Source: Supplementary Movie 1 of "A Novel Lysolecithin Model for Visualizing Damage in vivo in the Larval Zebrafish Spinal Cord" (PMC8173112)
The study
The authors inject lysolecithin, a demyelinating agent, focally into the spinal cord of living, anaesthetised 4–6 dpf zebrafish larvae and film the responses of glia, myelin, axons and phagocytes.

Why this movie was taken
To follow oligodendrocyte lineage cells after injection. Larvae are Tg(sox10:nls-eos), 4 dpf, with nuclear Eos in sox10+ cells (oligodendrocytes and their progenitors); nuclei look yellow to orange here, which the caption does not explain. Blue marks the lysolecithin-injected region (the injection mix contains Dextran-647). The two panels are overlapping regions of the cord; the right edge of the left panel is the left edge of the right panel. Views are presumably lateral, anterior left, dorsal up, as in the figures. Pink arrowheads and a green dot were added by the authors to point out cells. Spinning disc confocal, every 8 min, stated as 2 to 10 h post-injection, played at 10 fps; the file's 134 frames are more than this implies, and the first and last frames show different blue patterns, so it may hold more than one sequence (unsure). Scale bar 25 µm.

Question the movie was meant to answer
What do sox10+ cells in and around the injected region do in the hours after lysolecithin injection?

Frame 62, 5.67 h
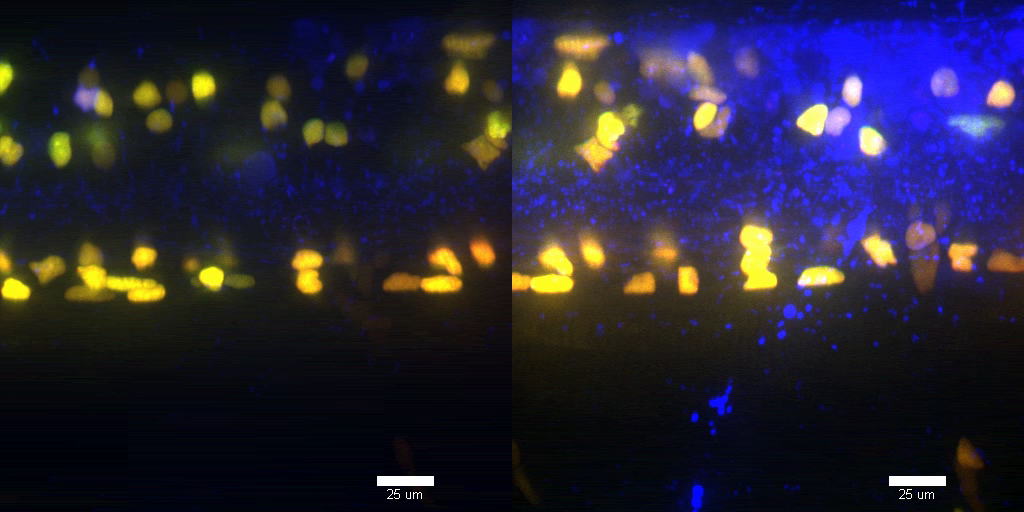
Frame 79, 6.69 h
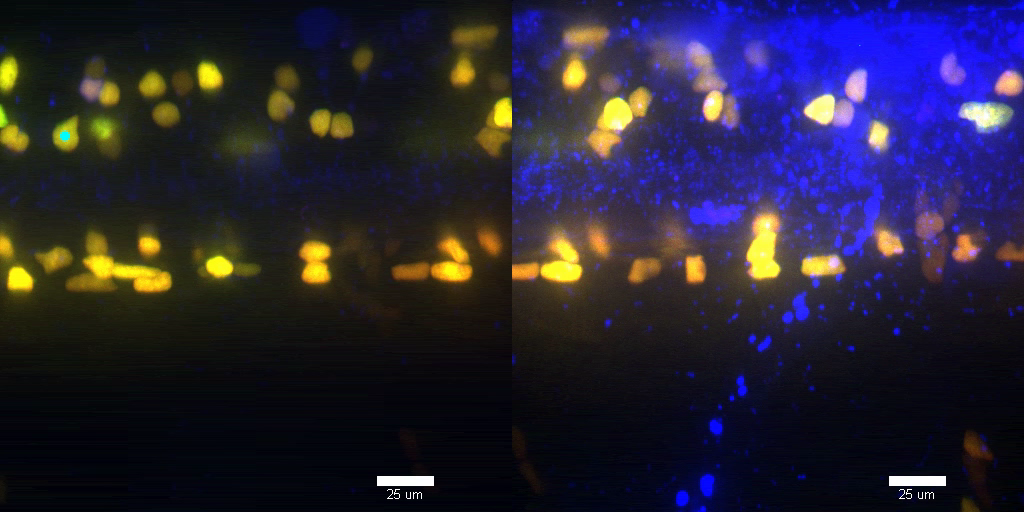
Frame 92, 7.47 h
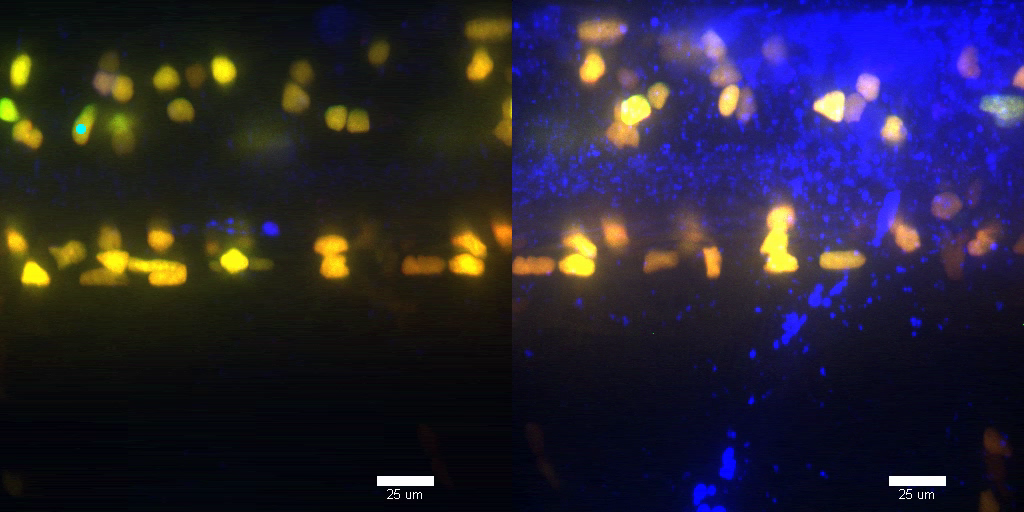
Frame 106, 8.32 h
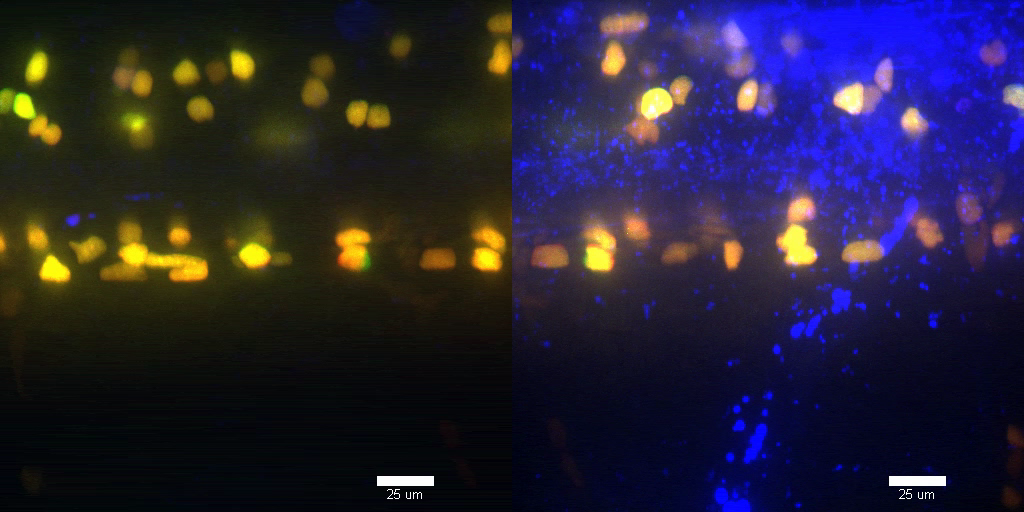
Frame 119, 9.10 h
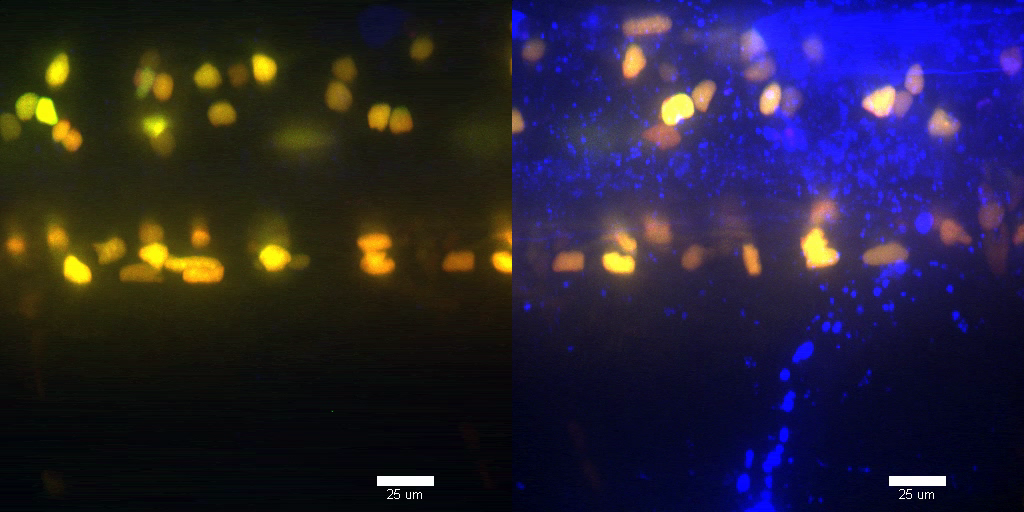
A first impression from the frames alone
A dextran-laden body makes repeated round trips between lesion and distant cord along one tract. Frames: a bright dextran body leaves the lesion side, runs about 190 µm along the dorsal side of the ventral row, comes back to the stacked nuclei (about 6.1-6.7 h), goes out again to the view edge (about 7.2-7.7 h), and a similar body returns (8.3-8.9 h). It is broad near the lesion and drawn out or beaded farther away. Known: phagocytes in this study's mpeg1 larvae use the same ventral tract. Inference: one phagocyte may shuttle, carrying its load out without obviously dropping it, instead of arriving once and staying. This would be patrol, or spread of ingested material along a tract. Identity is not marked, and one-cell continuity is broken at the view edge.

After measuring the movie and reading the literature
Dye-laden cell leaves and re-enters a lesion
In one injured larval zebrafish spinal cord, one dye-filled wandering body, probably an immune scavenger cell, was followed out of the lesion, back in, and out again for more than 300 micrometres; the same or a similar body later returned.

What cannot be tested comes first: phagocytes are unlabelled in this sox10:nls-eos larva, there is no dye-only movie, and the body leaves view for six frames. The question is whether phagocytes reaching a lysolecithin lesion stay, or come and go with what they have eaten.

In one larva, one dextran-bright, shape-changing body enters the lesion from the right (frames 69-72), runs left along the dorsal edge of the ventral sox10+ row, turns at frames 76-77 about 170 µm away, and is back at frame 80. It leaves again at 85 and passes the left edge after 96, more than 300 µm away (kymograph in 36). A similar body reappears at 103, retraces the tract and turns dorsally into the lesion at 118-120. Drift was corrected, panels aligned by their overlap, no frames duplicated, and nothing comparable was tracked earlier in the left panel. So one full round trip and a second departure are seen; a second return by the same cell is not shown.

The displayed times are wrong. Methods gives 8 min per frame and Figure 2F agrees by eye, placing the event at about 11-18 hpi and speeds at 3-7 µm/min.

Several measurements go against a simple shuttle. The tracked blob is small and dim during the lesion stop. The returning body is dimmer. A second loaded body leaves the opposite way in frames 109-115. The far turning point does not recur. Outing 1 is faster than published microglia. Dimming is confounded by falling left-panel brightness and clipping; no deposit appeared along the path, but that test lacked a positive control. Cargo delivery therefore remains open.

Phagocyte identity is inferred from form, crawling speed and the absence of a travelling Eos nucleus. In labelled larvae, mpeg1+ cells use the ventral tract in Movies 2 and 4, inbound only; ventral round trips occur in 0 of 3 other movies. One mpeg1+ cell in Movie 4 goes out, back and out again on the dorsal tract, followed by eye.

The paper says mpeg+ cells move quickly through the CNS, without trips or tracks. The nearest known work, PMC4553390, already describes spinal microglia patrolling up and down and carrying cargo away; PMC6402705 describes repeated boundary crossing and distal travel with debris. What remains new is one loaded return to a lysolecithin lesion, and ordinary patrol explains it as well as purposeful shuttling. A dextran plus mpeg1 reporter larva, a longer field and a dye-only control would decide.

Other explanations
1) Several loaded phagocytes. A second loaded body is seen (f109-115). About 15% for f72-96, about 45% for the return leg.
2) Ordinary patrol with dye as passenger, the lesion playing no part. Fits published patrolling and the non-recurring turning point; the inbound legs do end in the lesion, but only 1 complete return and 1 of uncertain identity were seen. About 60%; not separable from lesion-directed trips here.
3) Delivery of cargo to distant cord. No deposit found in view, test without positive control; dimmer return is compatible with it but confounded. About 10%, untested beyond the edge.
4) Dextran inside an axon. Size, shape change, reversals and dorsal turns argue against. About 2%.
5) Free dye or fluid flow. Compact reversing body; about 1%.
6) Splice, duplicate or drift artefact. Excluded by drift correction, absence of duplicates and simultaneous sighting in the panel overlap.
7) Sox10+ cell. No Eos nucleus travels with it by eye; about 3%.

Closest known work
Nearest: PMC4553390 (opened, passages): about 30% of spinal microglia in 3 dpf zebrafish 'patrolling up and down the spinal cord', 98 µm/h on average, up to 241 µm within 2 h; after neuron ablation AnnexinV cargo accumulates in microglia and is carried away. Same: phagocyte, cord axis, distance, cargo leaving the site. Left as new: one dye-loaded body returning to a lysolecithin lesion once and leaving again.
PMC6402705 (opened, passages): after root avulsion, microglia cross the spinal boundary 6.25 times on average, re-enter and travel to distal CNS with debris. Same: repeated crossing, distal travel with load. Differs: avulsion and a CNS/PNS boundary.
PMC7604347, PMC9686117: search results only, not opened; leukocyte wound migration and neutrophil reverse migration.
Cunha et al. 2020 (zebrafish lysolecithin) did not come up in search and is unchecked.

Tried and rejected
Intensity as load: abandoned (clipping, unequal panels, falling left-panel brightness). Deposit test: 17/0/0 gaining pixels, no positive control, so weak. Recurring turning point: not found, 170 µm versus more than 300 µm. Displayed times: replaced by 8 min/frame. Ventral round trip in other movies: looked for, 0 of 3. Axonal transport, free dye, splice: rejected. Fig 2F was matched to frames by eye, not by registration; the Movie 4 round trip was followed by eye, not tracked.

